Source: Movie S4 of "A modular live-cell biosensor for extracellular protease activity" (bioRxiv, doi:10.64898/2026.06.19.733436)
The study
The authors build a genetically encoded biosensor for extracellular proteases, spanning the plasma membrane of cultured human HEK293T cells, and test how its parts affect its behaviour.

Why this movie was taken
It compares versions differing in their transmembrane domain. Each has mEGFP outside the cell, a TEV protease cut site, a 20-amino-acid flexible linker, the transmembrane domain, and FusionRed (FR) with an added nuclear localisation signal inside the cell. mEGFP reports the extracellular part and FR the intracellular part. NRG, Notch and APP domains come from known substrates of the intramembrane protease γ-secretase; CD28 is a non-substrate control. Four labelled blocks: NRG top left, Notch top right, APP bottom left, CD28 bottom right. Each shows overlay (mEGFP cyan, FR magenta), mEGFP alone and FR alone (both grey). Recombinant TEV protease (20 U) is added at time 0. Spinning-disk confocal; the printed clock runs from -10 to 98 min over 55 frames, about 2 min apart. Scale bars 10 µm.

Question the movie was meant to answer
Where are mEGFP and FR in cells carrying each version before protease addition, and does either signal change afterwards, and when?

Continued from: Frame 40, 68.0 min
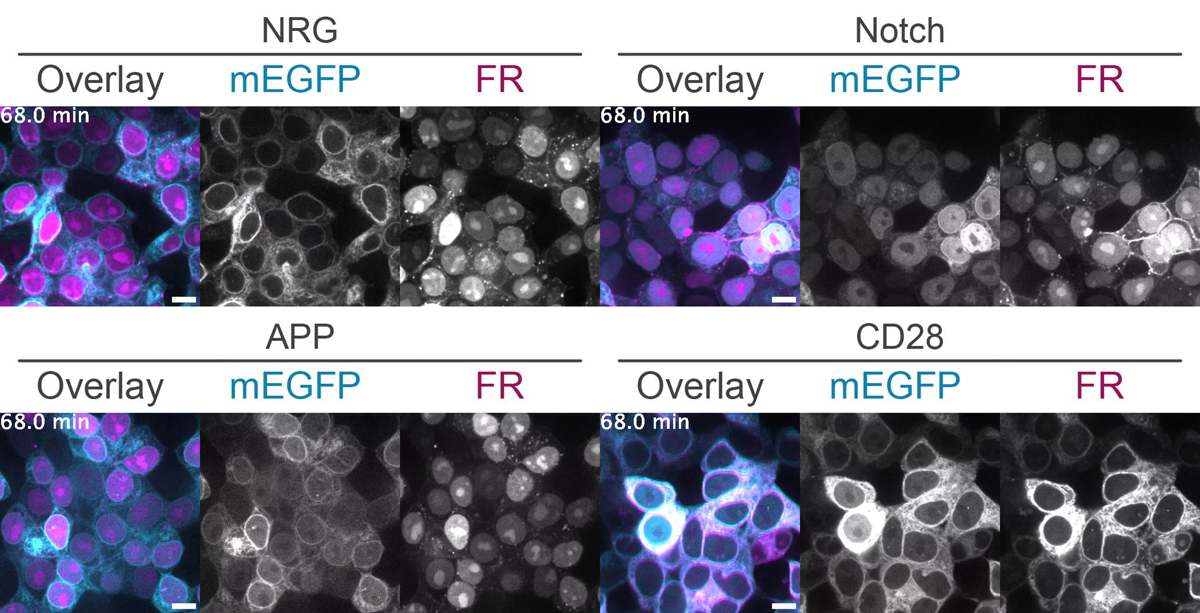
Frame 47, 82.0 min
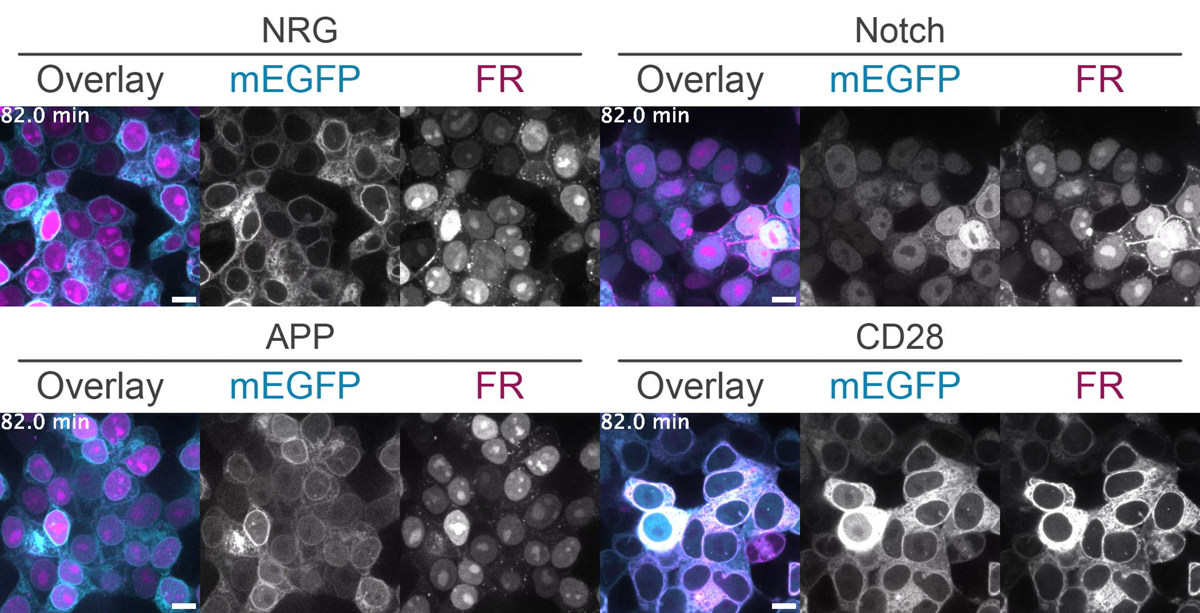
Sensor release remains in its slow tail. Most NRG and APP nuclei keep their FR without a sustained rise, although NRG nuclei have slipped slightly below their earlier plateau, and their borders stay nearly FR-free.

The NRG cell entering mitosis loses its nuclear compartment. By 72 min its FR is spread almost evenly through the rounded cell, while mEGFP forms a bright central focus, then radiating and curved strands. Nuclear envelope breakdown explains both: imported FR mixes with cytoplasm as sensor-bearing ER and envelope membranes rearrange. From about 80 min mEGFP clears from part of the middle, and FR is slightly richer there, in a faint band. These may be chromosomes retaining some FR, which would put the cell in prometaphase, but no DNA marker confirms it.

The bright Notch nucleus keeps its mEGFP-dark, FR-bright nucleolus and its surrounding FR-poor cytoplasm, so it remains in interphase. FR still lines neighbouring borders, so some stubs remain at the surface, and Notch nuclei are still gaining FR slowly.

The early nucleolar FR has faded from most CD28 nuclei, which are dark again beside the reticular pool, so most FR there is still tethered.

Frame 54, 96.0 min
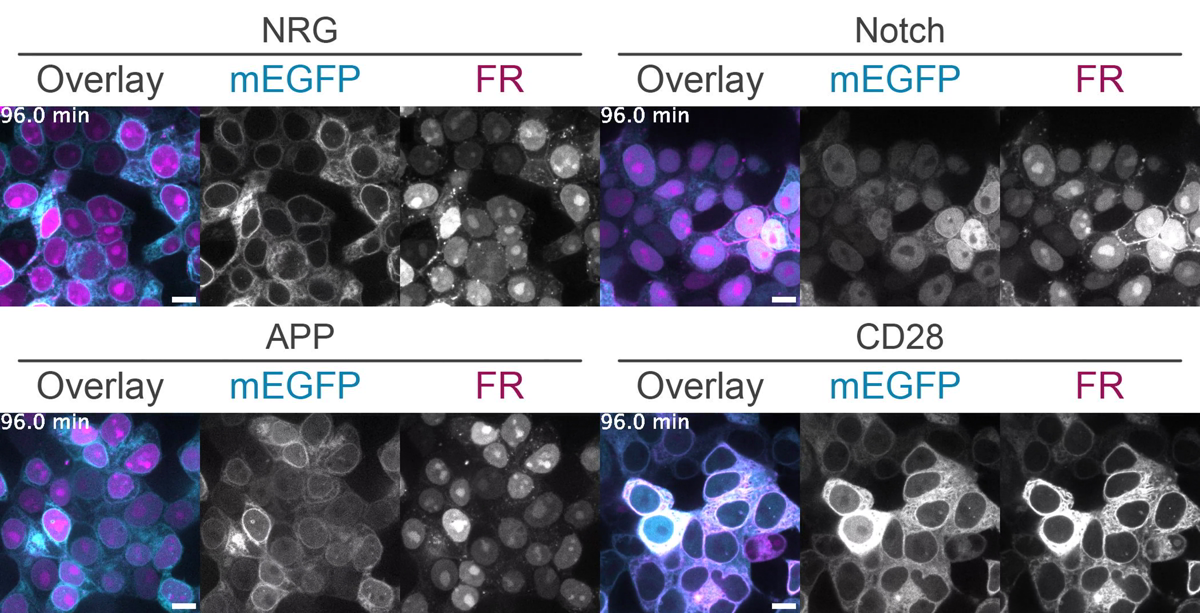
Release of FR stays in its slow tail in NRG and APP cells. NRG nuclear FR has drifted about one sixth below its level at 26 min, through bleaching, export or turnover, while APP nuclei hold level, and neither population's borders refill with both reporters. Small FR puncta persist near NRG borders, probably endosomal or lysosomal sensor.

The clearest change is in the dividing NRG cell. By about 90 min its mEGFP-bearing strands have left the cell centre and gathered around an mEGFP-poor middle, matching the largely membrane-free spindle zone of other mammalian mitotic cells [PMC9066052]. FR is about a quarter brighter inside this zone than in the surrounding cytoplasm and narrows to an oblique band, probably chromosomes lining up at a metaphase plate and holding some FR. The band does not split, so anaphase has not begun.

The bright Notch nucleus elongates slightly but keeps its FR-bright nucleolus, so it is not dividing. FR remains along several borders in that cluster, so stub clearance is still incomplete.

CD28 nuclei are nearly as FR-dark as before TEV. The two brightest cells keep mEGFP in their nuclei, perhaps a fragment lacking FR, but did so from the start, so it is not a response.

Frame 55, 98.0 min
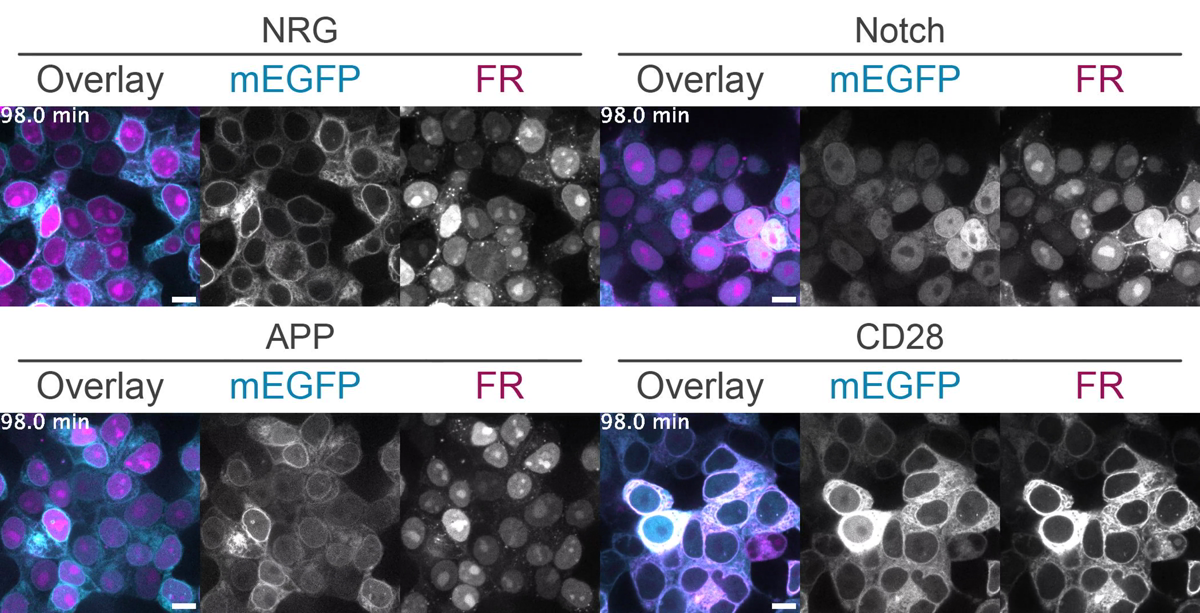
The system ends in the same slow tail, and no reporter changes compartment in these last two minutes. NRG and APP nuclei still hold FR, including in probable nucleoli, while mEGFP stays around nuclei and in the reticular cytoplasm, so freed FR is retained and the pool TEV probably cannot reach persists. FR puncta near NRG borders only shift slightly, as expected for endosomes or lysosomes.

FR still lines borders in the bright Notch cluster, so some probable stubs remain uncleared after 98 minutes, even though Notch nuclei now hold about 60-70% more FR than at the start. CD28 nuclei end dark beside a bright reticular pool, which fits most FR remaining tethered. Their small, passing FR gain shows that the block was not absolute, and because most of that sensor is internal, limited TEV access could contribute to the difference from NRG.

The NRG cell in probable metaphase keeps its dispersed FR and its faint central FR band, without separating it, so the movie ends without showing division or whether FR re-enters daughter nuclei. The bright Notch nucleus ends in interphase, with its nucleolus intact.

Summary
The sensor links two cuts. TEV sheds the extracellular mEGFP, and the remaining stub should become a γ-secretase substrate, freeing FR for nuclear import. From -10 min until TEV addition, each population kept a steady distribution. NRG nuclear FR was already about half above its start at 2 min, while mEGFP in the same nuclei was not; it had made half its gain by 6 min, about four-fifths by 12 min and reached a plateau by 18-20 min. Border FR fell as nuclei and probable nucleoli brightened. APP cells responded faster but from a weaker FR supply: most nuclei were near a plateau by about 4 min. Border mEGFP faded over about 4-22 min, exposing a perinuclear and reticular pool, probably ER that TEV cannot reach. Notch cells lost border mEGFP by about 12 min yet kept border FR, as uncleared stubs would, and their nuclear FR crept up to 1.6-1.7 times its start while nuclear mEGFP stayed flat. CD28 nuclei stayed dark beside their cytoplasm but gained a little FR, with faint nucleoli from about 12 to 40 min, then lost it. NRG nuclear FR drifted down by about one sixth after 26 min.

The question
Largely answered. Before TEV (-10 min), NRG and APP carried both reporters at borders plus internal mEGFP; APP had weaker, faintly interior FR. Notch had thin borders and diffuse signal, with both reporters in nuclei. CD28 was largely reticular around FR-dark nuclei. Afterwards, NRG and APP lost border mEGFP and gained nuclear FR from about 2 min (compare -10, 2, 6, 12 and 26 min). Notch shed mEGFP by 12 min and gained nuclear FR slowly over its high start. CD28 showed only a small, passing nuclear FR gain, and its shedding was never clear beside the internal pool. The order NRG and APP fast, Notch slow, CD28 minimal fits γ-secretase. This movie has no inhibitor or no-TEV control, but the study's companion movies do: in NRG-sensor cells, γ-secretase inhibitors leave FR at borders after mEGFP is shed, and without TEV both reporters stay put.

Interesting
1. Bright Notch cells kept FR on borders without matching mEGFP from about 12 to 98 min while nuclear FR rose slowly. Slow γ-secretase cutting, saturation at high expression, or poor enzyme access could explain it. I am confident of the separation and the slow gain, unsure of the cause. Blotting for stubs with and without a γ-secretase inhibitor, across expression levels, would test this.

2. CD28 nuclei gained about 30% more FR, without mEGFP, then returned close to baseline by the end. The non-substrate control may therefore release a small pool through limited intramembrane cleavage or other breakdown. Confidence is good for the signal, low for the route. Repeating CD28 with an inhibitor, and without TEV, would separate these. Separately, mEGFP lay in nuclei before TEV in Notch cells and the two brightest CD28 cells, perhaps as uninserted sensor and a fragment; fractionation and blotting would identify the species.

3. One NRG cell's imported FR dispersed at about 66-72 min while mEGFP-bearing membranes rearranged around an emptying centre, and a faint central FR band formed from about 80 min, probably chromosomes aligning at metaphase. Division could therefore mimic signal loss. Confidence is good for mitosis, moderate for the plate; a chromatin marker and longer imaging could show whether daughter nuclei re-import FR.

